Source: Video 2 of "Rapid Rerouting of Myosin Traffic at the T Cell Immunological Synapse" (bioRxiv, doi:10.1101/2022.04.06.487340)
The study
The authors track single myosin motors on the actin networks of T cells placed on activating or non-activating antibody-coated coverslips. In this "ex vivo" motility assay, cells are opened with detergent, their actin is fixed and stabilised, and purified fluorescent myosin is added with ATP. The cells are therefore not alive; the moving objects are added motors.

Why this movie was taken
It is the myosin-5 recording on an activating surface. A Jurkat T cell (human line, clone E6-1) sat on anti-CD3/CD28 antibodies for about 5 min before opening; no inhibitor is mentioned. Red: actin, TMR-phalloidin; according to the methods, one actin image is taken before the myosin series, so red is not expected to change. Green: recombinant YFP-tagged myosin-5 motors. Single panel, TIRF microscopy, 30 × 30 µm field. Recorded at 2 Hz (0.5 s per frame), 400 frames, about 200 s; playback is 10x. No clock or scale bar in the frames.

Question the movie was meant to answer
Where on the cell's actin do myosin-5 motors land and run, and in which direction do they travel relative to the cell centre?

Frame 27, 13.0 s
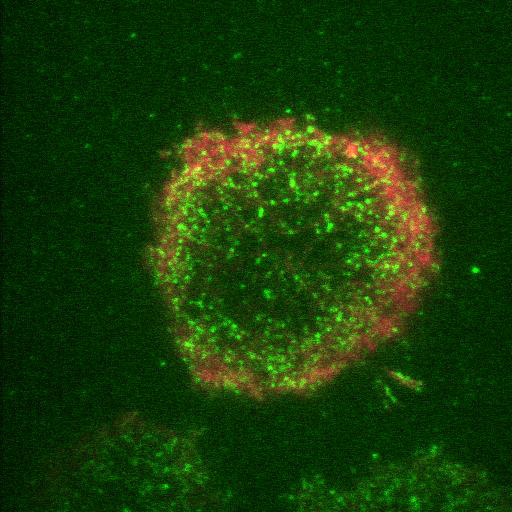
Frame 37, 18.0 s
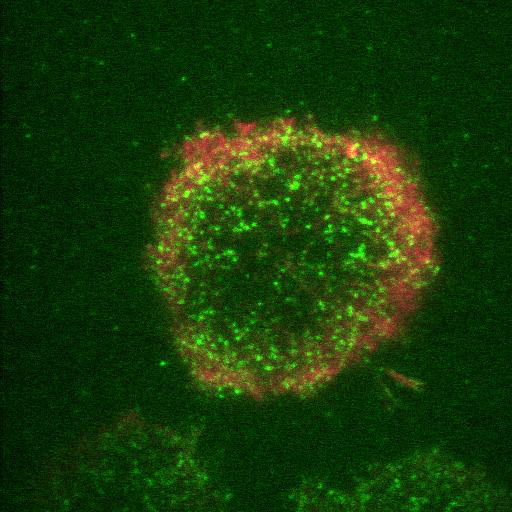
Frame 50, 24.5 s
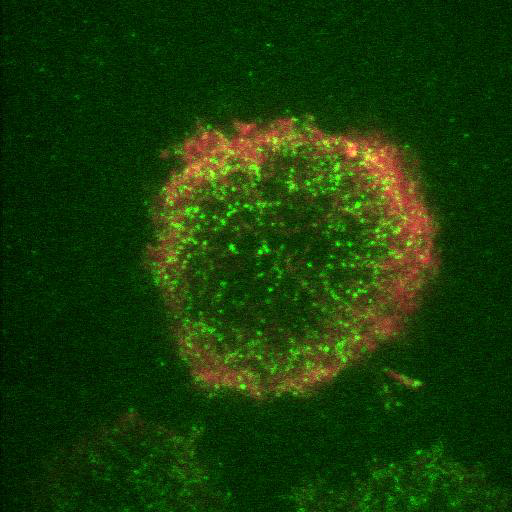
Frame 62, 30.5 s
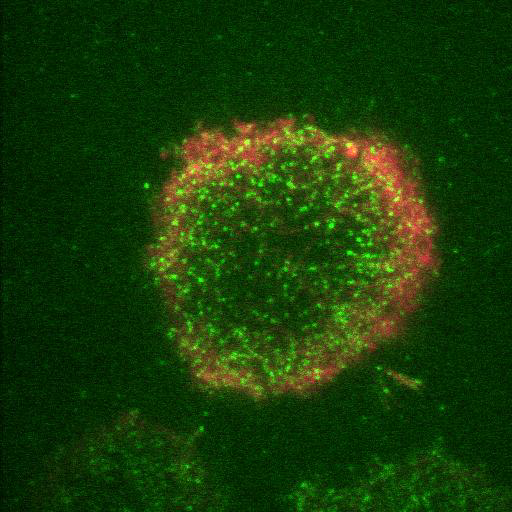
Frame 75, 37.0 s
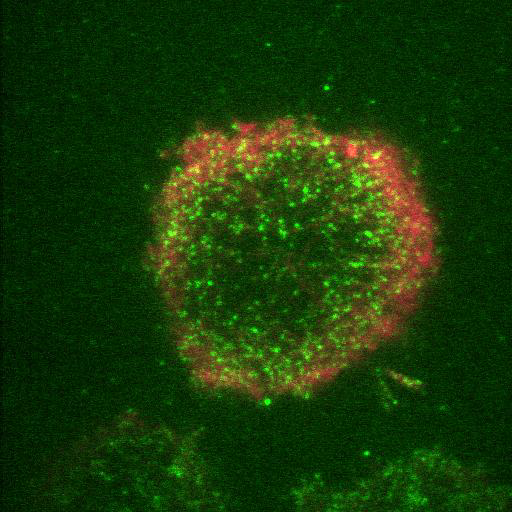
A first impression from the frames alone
Rows of motors from different directions seem to aim at one faint actin spot near the cell centre. Seen: a weak phalloidin patch recurs at the same central place in many close-ups (for example 18.0, 62.5, 79.5 and 96.5 s). Motor rows seem to end at or point to its neighbourhood. At 51.0 s two rows spread from it like a V, at 142.5 s a row follows nearly the lower arm of that V, and oblique rows at 11.0, 150.0, 153.5 and 171.0 s also lead toward it. The notes describe these rows separately, as thin filaments of mixed orientation, without a common origin. Inference: there may be a small central actin hub on which radial filaments converge. Inward runs would then put barbed ends at the hub, so it could be a nucleation or capture site near the centrosome or the membrane. The phalloidin feature is faint and the rows were picked by eye, so chance alignment is a real alternative.

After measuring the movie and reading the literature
Inward motor tracks near a central actin knot
In the one activated cell tested, added myosin-5 motors ran toward a small actin knot near the cell centre along 2 of 8 traced paths, both from the lower right, but no common meeting point was shown beyond the general inward traffic the authors already report.

The test that this finding needs, a common crossing of motor runs tighter than general inward traffic, came out against it: counting repeated runs on one filament once, the central spot receives 9 bearings versus 6.6 expected, P = 0.15, and a point just as good arises anywhere in the null. The other needed tests, more cells and a centrosome or nucleator stain, cannot be run here.

What remains is one cell. Averaging red reveals a hooked actin feature 0.8 um from the cell centroid, the brightest local peak within 2.9 um. Its reappearance through the movie is not evidence, since red is a single still; the motor image slides about 4 px per axis beneath it, which misplaces late rows judged by eye.

After drift correction, summed motors draw the same sparse filament web as phalloidin, and filaments can be seen running up to the feature from below and lower right. In a ring of 0.35-2.9 um both images are most radially ordered around a point 1.2 um from the centroid, above maps with shuffled orientation. That null also erases the general radial order, so it does not show a hub. The peak shifts with ring size, actin elsewhere ties with it on a finer grid, and the second half of the motor recording peaks elsewhere.

Motors move toward the node on 2 of 8 traced paths with intervals excluding zero; the two probably share their last stretch. Two of 8 lean inward and 4 of 8 have no net direction. The same measure gives strong outward movement on the detached microvilli. Barbed ends toward the node on the lower-right side are therefore inferred. Central runs are 75% inward overall, but the 7 nearest runs are not inward on average, and only 1 run ends within 12 px of the node.

The source paper plots this same cell in Fig. 2A with inward traces around a sparse centre, and states that central actin focuses myosin-5 toward the middle of the synapse. Filaments radiating toward the centre are described in activated Jurkat cells, and classical actin foci are reported absent in Jurkat. No like-for-like movie exists; 0 of 3 motor movies in other conditions shows central convergence.

Verdict: a real central actin patch, partly one-sidedly approached, inside an inward network already reported. Only its status as an off-centre node would be new, in 1 cell, at about 0.13.

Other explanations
1) A true actin-organising site with barbed ends gathered at it. For: filament map, lower-right inward paths. Against: 4 of 8 paths have no net direction, runs do not finish there, no centrosome, formin or Arp2/3 stain exists in these data. About 0.13.
2) Pure chance: the patch has no relation even to the filaments near it. For: P = 0.15, shifting map peaks, a rival actin peak tying on a finer grid. Against: filaments are visible running up to it in the summed motor image. About 0.12.
3) Artefact of overlay drift, compression or extraction. Drift is real and affects by-eye rows; the map persists after correction. Collapse of cytoplasmic actin onto the glass on opening the cell is untested. About 0.05.

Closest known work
Nearest: the source preprint (opened): same cell, inward traffic plotted. Left as new: only the off-centre patch as a partial node, in 1 cell.
PMC13371924 (opened, passages): activated Jurkat cells, central ramified network, filaments radiating toward the centre of the interface; no motor polarity or single hub in the passages read.
PMC6898998 (opened, passages): ramified central actin in Jurkat and primary T cells; actin foci in primary cells, absent in Jurkat.
PMC4355629 (opened, passages): WASP-dependent foci, not detected in Jurkat; central clusters lack foci.
PMC8873515 (opened, passages): centrosomal actin review, cleared during synapse assembly.
PMC4802043 (abstract only): centrosomal Arp2/3 falls on activation. PMC5316839 (abstract only): actin stars and asters in adhering HeLa cells.

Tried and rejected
Loose tracking: frame-shuffled control gave nearly as many linear runs (1001 versus 1267), replaced by stricter runs. Chained drift estimate (1.7 px) was too small; direct registration in six regions gave about 4 px. Unbalanced heading scan gave (272,312), following dense right-hand traffic. Sector-balanced heading score was below its inward null. Raw crossing excess did not survive counting distinct bearings. Path directions are not counted as eight independent filaments because paths can share stretches.

